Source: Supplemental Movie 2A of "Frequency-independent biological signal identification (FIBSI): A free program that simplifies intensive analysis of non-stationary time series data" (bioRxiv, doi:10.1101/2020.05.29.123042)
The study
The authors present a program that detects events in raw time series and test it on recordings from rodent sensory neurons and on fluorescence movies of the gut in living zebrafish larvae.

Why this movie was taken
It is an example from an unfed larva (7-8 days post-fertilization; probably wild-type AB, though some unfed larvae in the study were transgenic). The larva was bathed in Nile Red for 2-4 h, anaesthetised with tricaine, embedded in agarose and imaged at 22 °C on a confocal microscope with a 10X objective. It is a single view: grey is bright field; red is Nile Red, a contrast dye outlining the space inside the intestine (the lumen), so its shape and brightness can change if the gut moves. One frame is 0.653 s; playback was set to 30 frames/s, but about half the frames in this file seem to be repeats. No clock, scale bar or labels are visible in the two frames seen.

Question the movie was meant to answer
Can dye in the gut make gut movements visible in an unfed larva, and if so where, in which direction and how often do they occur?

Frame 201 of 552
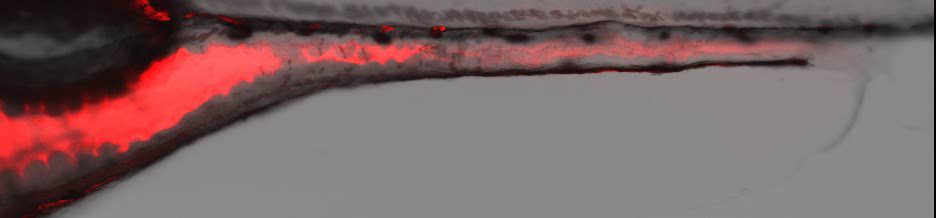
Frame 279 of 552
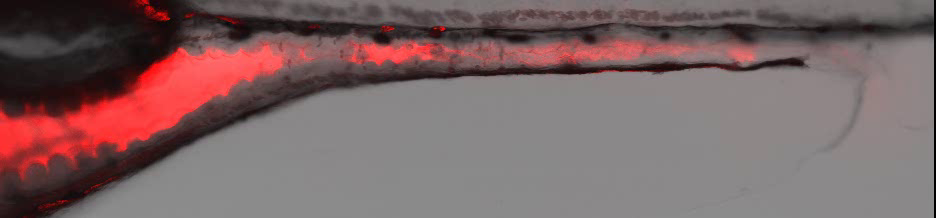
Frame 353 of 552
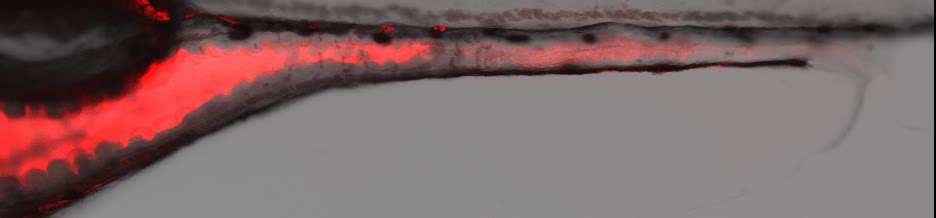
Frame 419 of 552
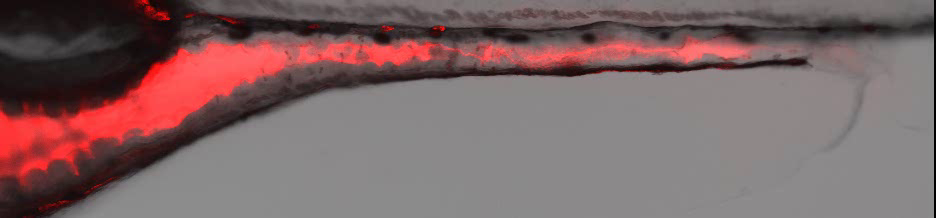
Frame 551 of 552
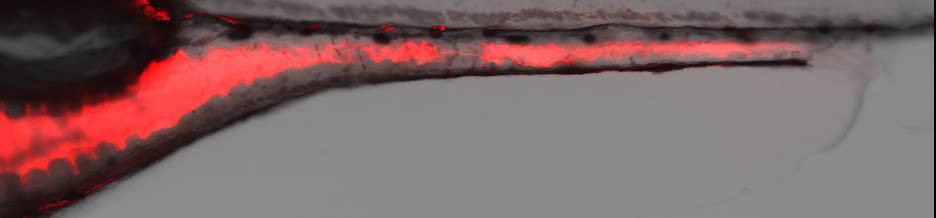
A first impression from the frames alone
Each squeeze is preceded by an abrupt distension that is absent from the first two cycles and grows later. Seen: in the kymograph, the squeezes near frames 20 and 90 end a narrow, fold-split band of dye with no swelling beforehand. From about frame 145, each cycle has two stages: a long plateau with dye at the lumen edges, then a sudden filling of the full lumen height shortly before emptying. The filled block is tallest and longest near frames 440 and 510, while the cycle interval stays nearly constant. Inference: filling may be an active step, such as wall relaxation ahead of the ring or dye driven in from the bulb. Its size could then vary without changing the pacemaker interval. Recovery from anaesthesia, or a lumen filling gradually, could also cause the growth.

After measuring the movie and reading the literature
Gut segment fills more before each regular squeeze
In one unfed zebrafish larva, the stretch of gut just behind the bulb filled with dye before the squeezes, and this filling roughly doubled over eight squeezes that kept coming about every 47 seconds; the growth was not reproduced in four other larvae and its cause was not tested.

What could not be tested comes first: no muscle activity, wall tone or volume was recorded, so why the segment fills, and why it fills more, stays open.

What is seen is a regular peristaltic rhythm in one larva. Eight squeezes pass a point just behind the bulb, 47.3 s apart (CV 2.9%). The lumen there fills before it empties. Peak height rises from 12 to 26 px, with one reversal (cycle 5), and rises at 5 of 5 positions checked. Drift, focus, exposure and repeated frames do not explain it, though the red channel clips and only one plane was imaged.

Two parts of the first reading fail. Filling is not absent from the second cycle (dye x1.38), and the first is truncated. Relative filling is nearly level over cycles 3-7 (1.60-1.81), so this is a ramp in height, not a switch.

The plainest account is that dye is pushed aborally from bulb and neck. The neck loses 10-28% of its dye in 6 of 6 later cycles, and the bulb's drop tracks filling (rho 0.86, 7 cycles). Several measurements count against a complete account of this kind. Neck loss does not predict filling (rho 0.43, p=0.33). The bulb correlation weakens without cycle 2 (p=0.10), and both quantities rise with time. Filling leads neck half-closure in 6 of 6 later cycles. The bulb gains dye towards the peak in cycles 3-5, the late whole-bulb lag test is null, and in-plane dye does not balance in cycles 6-8. I had thought the waves began progressively further forward; they do not (rho -0.44, p=0.39). Push and wall relaxation therefore both remain possible.

The four other movies show filling ahead of squeezes at some sites (54 of 69 site-waves), but none shows consistent, significant growth in absolute peak across its three sites. Relative filling rises nominally at 11 of 12 sites, significantly at one. Growth should be claimed only for the larva of Movie 2A.

The source paper draws the basic event, a bulge ahead of the midgut ring (Fig 3D), and predicts the intensity rise. Figs 3 and 4 and Supplemental Fig 3 were opened. Nearest papers opened are calcium imaging of the larval zebrafish gut (PMC8821699) and distension ahead of a ring in rabbit colon (PMC3997013). What is left is small: in one larva, filling per wave rose while timing held. Volumetric imaging with muscle calcium in several larvae would separate push from relaxation.

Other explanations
1. Active wall relaxation ahead of the ring. For: filling leads neck half-closure in 6 of 6 cycles 3-8; neck open while the segment fills in cycle 8. Against: some bulb dye is lost before filling, so passive filling is possible. Untested. About 20%.

2. Gradual recovery from tricaine, or another slow change in this larva. For: rise over the movie. Against: tricaine was in the agarose, interval is flat, absolute peak shows no consistent growth in 4 of 4 other movies. Not tested at different doses. About 15% for the growth.

3. Dye or folds shifting in the single focal plane. For: one optical plane, clipped red, unbalanced dye. Against: steady static spot and focus; height grows at 5 of 5 positions; bright-field tissue moves in step. Volumetric test impossible here. About 10%.

4. Pacemaker change. Against: CV 2.9%, interval vs cycle rho -0.07, vs height -0.31 (7 intervals). Under 3%.

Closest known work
Nearest in this animal, PMC8821699 (passages opened): calcium imaging of larval zebrafish gut muscle, contraction on the oral side of a bolus, ascending and descending waves, weaker cycle of about 1 per min. Same motor pattern; lumen-height growth not seen in the passages read.

Nearest in principle, PMC3997013 (passages opened): rabbit colon; content propelled by a ring distends the gut just anal to it. Same principle, different animal.

Source paper 10.1101/2020.05.29.123042 (opened): same larva, bulge ahead of contraction as a model.

PMC10703907 (passages opened): mouse intestine, filling and ballooning before discharge. PMC6357389 (passages opened): larval peristaltic rate and bulb emptying. PMC12346124 (passages opened): review.

PMC11611181, PMC13248669: listing only. The older zebrafish motility maps the source cites (refs 31, 34) were not opened.

Left as possibly new: in one larva, filling before the squeeze rose over 8 cycles while the interval stayed fixed.

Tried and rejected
Waves starting progressively further forward: rejected. Neck closure as driver of the growth: not supported. Whole-bulb lag: significant early (p=0.02, lag 10) although the bulb is net gaining, not late (p=0.78); x=100-200 was p=0.056 early and p<0.002 late; eight region-window pairs, uncorrected. Repeats, drift, focus, exposure: none found. First axis band misplaced and redrawn. Cycle 2 half-rise is ambiguous (frame 70 in a check), so it is left out of the lead count. Half-rise in cycle 4 also differs between the two measures (218 vs 205), so lead times are approximate. The squeeze finder in other movies misses or splits some waves.

